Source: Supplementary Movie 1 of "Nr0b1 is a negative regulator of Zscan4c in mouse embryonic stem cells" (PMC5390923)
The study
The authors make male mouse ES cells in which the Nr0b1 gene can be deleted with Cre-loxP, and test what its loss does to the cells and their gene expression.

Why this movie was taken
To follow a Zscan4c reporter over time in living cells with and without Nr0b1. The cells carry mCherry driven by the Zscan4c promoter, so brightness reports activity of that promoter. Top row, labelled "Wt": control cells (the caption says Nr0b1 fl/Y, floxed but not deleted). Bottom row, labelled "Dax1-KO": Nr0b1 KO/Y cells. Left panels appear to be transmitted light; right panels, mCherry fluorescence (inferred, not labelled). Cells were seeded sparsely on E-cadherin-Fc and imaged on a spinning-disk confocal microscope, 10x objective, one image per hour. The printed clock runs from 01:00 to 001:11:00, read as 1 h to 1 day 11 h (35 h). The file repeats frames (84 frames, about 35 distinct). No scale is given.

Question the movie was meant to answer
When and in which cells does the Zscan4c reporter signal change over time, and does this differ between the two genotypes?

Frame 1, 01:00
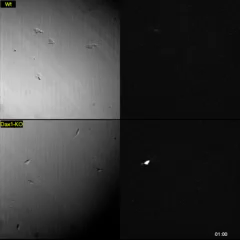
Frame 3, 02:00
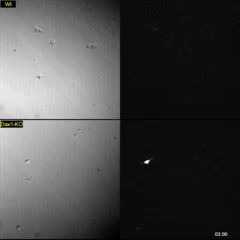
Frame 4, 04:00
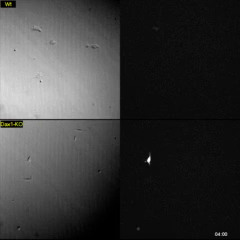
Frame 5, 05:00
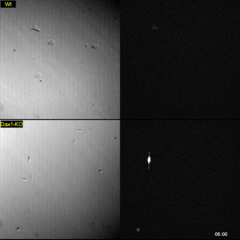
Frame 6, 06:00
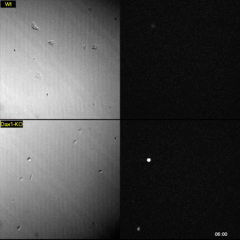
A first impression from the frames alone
Knockout lineages may divide at longer intervals (about 16-17 h) than a control group (about 10-12 h). Control cells in the rightmost group round and divide at about 14-15 h, then again in a cluster at about 25-27 h, giving a 10-12 h interval. A distant knockout cell divides at 2-3 h and that group next shows an apparent division at about 19 h. A lower knockout cell divides at 16-18 h, and a cell in the same lineage rounds at 34 h and has probably divided by 35 h. Both knockout intervals are therefore about 16-17 h. The notes attribute the smaller knockout population to founder number and death; this suggests a longer cycle in living, reporter-dark cells could also contribute. Long cycles have been linked to Zscan4 activation in ES cells (PMC4834046), so slower cycling could be a route from Nr0b1 loss to more reporter activity. The intervals rest on few divisions, and sister identity is uncertain.

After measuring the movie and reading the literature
Two knockout stem-cell lineages divided slowly
In this one movie the only two knockout stem-cell lineages that multiplied took about 18 hours per division against about 14 hours for the control cells that could be followed, but two lineages are too few to blame the missing gene, and slow growth of these cells was already published.

The first reader proposed that knockout lineages divide every 16-17 h and a control group every 10-12 h. The direction holds for the lineages that can be followed; the numbers, cause and mechanism do not go further.

The deciding test cannot be passed here. Founders are the independent units: two knockout lineages against three control groups, permutation p=0.1. There is one movie and one field per genotype.

The file is 84 consecutive hourly images, not 35 repeated ones, so fates could be followed further. In both dividing knockout lineages two generations are complete: 12, 15, 18, 18, 21, 23 h in one and about 16, 16, 18, 18, 19, 24 h in the other. Twelve of twelve divided, mean 18.2 h. The four first-generation intervals lie within the control range; the slowing is in the second generation. Two later cells took 27 and 31 h.

Thirteen traceable control cycles average 13.8 h, range 11-18 h, in three groups. The first reader's group was the fastest. The lower control group was slow early, and a fourth, partly reporter-positive control group was too crowded to time and later static. Crowding probably hides slow control cells, though adding two assumed 20-h cycles does not remove the difference.

Three of five knockout founders were reporter-positive at some time and left no followed lineage, so founder loss also explains the small knockout population. Inside the two dividing lineages, slow increase came from interval length. Eight of the twelve cells were as dark as dark controls. Dark does not exclude weak Zscan4: the same laboratory thinks this mCherry design probably shows only hyperactive cells.

Slow cycling leading to reporter activity is not supported. One lineage lit soon after roughly 16-h mother cycles, cells with 18-31 h cycles stayed dark, and the correlation is not significant.

The paper reports slow growth, more G2/M and more death, and followed cells from division to division for mCherry (Fig. 4f), but gives no intervals. Its mCherry-negative cells have nearly equal phase profiles in both genotypes (Fig. 5a), which weighs against a phase-specific delay. PMC4834046, opened, already ties long ES cycles to Zscan4 activity without Dax1 loss. What remains new is small: division times in two Nr0b1-null lineages, including reporter-dark cells. Many founders, with a nuclear marker and Nr0b1 add-back, would be needed.

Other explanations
1. Founder-to-founder variation unrelated to genotype. For: ES cycles run from under 10 to over 20 h and sisters resemble each other; founder-level p=0.1; the lower control group was slow early. Against: both knockout lineages lie above all 3 control groups. About 35%.

2. Local density or contact. For: an isolated control cell took about 18 h (22-40 h) while most clustered neighbours took 12-16 h. Against: the small knockout cluster shows no clear division from 42 to 62 h, so clustering did not speed it (by eye). About 20% as main cause.

3. Selection of fast control cycles: crowded slow cells are lost and the top-left control group was not timed. Against: the difference survives two assumed 20-h control cycles, and the centre group rose from about 8 cells at 22 h to about 16 at 40 h by eye. About 15% as the whole cause.

4. Zscan4c activity below detection lengthens the "dark" cycles. For: the same laboratory says direct mCherry probably shows only hyperactive Zscan4; Zscan4c induction enriches G2. Against: no signal above dark controls. Not excluded; about 40% given a genotype effect.

5. Phototoxicity or medium exhaustion. For: knockout intervals lengthen by generation (mean 14.8, then 19.9, then 27 and 31 h). Against: the control field keeps filling over the same hours. About 10% for the genotype difference.

6. Partial differentiation of knockout cells: endoderm markers rise, in patches. Not testable here.

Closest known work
Nearest opened: PMC5390923 (source; same cells, slow growth, no intervals) and PMC4834046 (opened): same laboratory, hourly imaging and lineage trees of ES cells; cycles run from under 10 to over 20 h, Zscan4 activity is higher in cycles around 20 h, and high activity precedes a shorter next cycle. Same: long cycles and Zscan4 linked. Differs: no Dax1-null trees in the parts read; activity falls within the same long cycle; telomere shortening is the proposed trigger.

What is left as new: division times of 12 cells in 2 Nr0b1-null lineages, 8 of them reporter-dark.

PMC8286181 (opened at passages): independent Dax1 knockout with apoptosis in LIF/serum, G1 fraction unchanged; no single-cell intervals in those passages.

PMC5833898 (opened at passages): sister ES cells on E-cadherin divide at similar intervals; supports the founder-effect rival.

PMC4205889 (search abstract only): Dax1 knockdown predisposes to differentiation.

PMC8920892 and PMC7067586 (search abstracts only): slow replication forks or replication stress favour a 2-cell-like programme; not Nr0b1.

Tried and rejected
- Founder-level permutation: p=0.1, cannot reach significance.
- Automated blob counting: doubling 18-19 h (control) and 29-37 h (knockout) over 10-42 h; rejected because it counts debris and misses crowded cells (24-39 control objects at 39 h depending on threshold).
- Longer cycle with more reporter: Spearman 0.41, p=0.23, n=10; lower lineage alone 0.44, p=0.38, n=6. No support, low power.
- Longer mother cycle before onset: the first two lower-lineage cells to light appear to come from the two longest of four mothers (21 and 23 h), a 1-in-6 coincidence with one identity uncertain; the distant lineage contradicts it.
- Fixed 16-17 h knockout interval: rejected (12-24 h).
- Control 10-12 h: only the right group (11-13 h).
- My earlier statement that slow increase in the field needs no death is withdrawn: it holds only inside the 2 followed lineages.

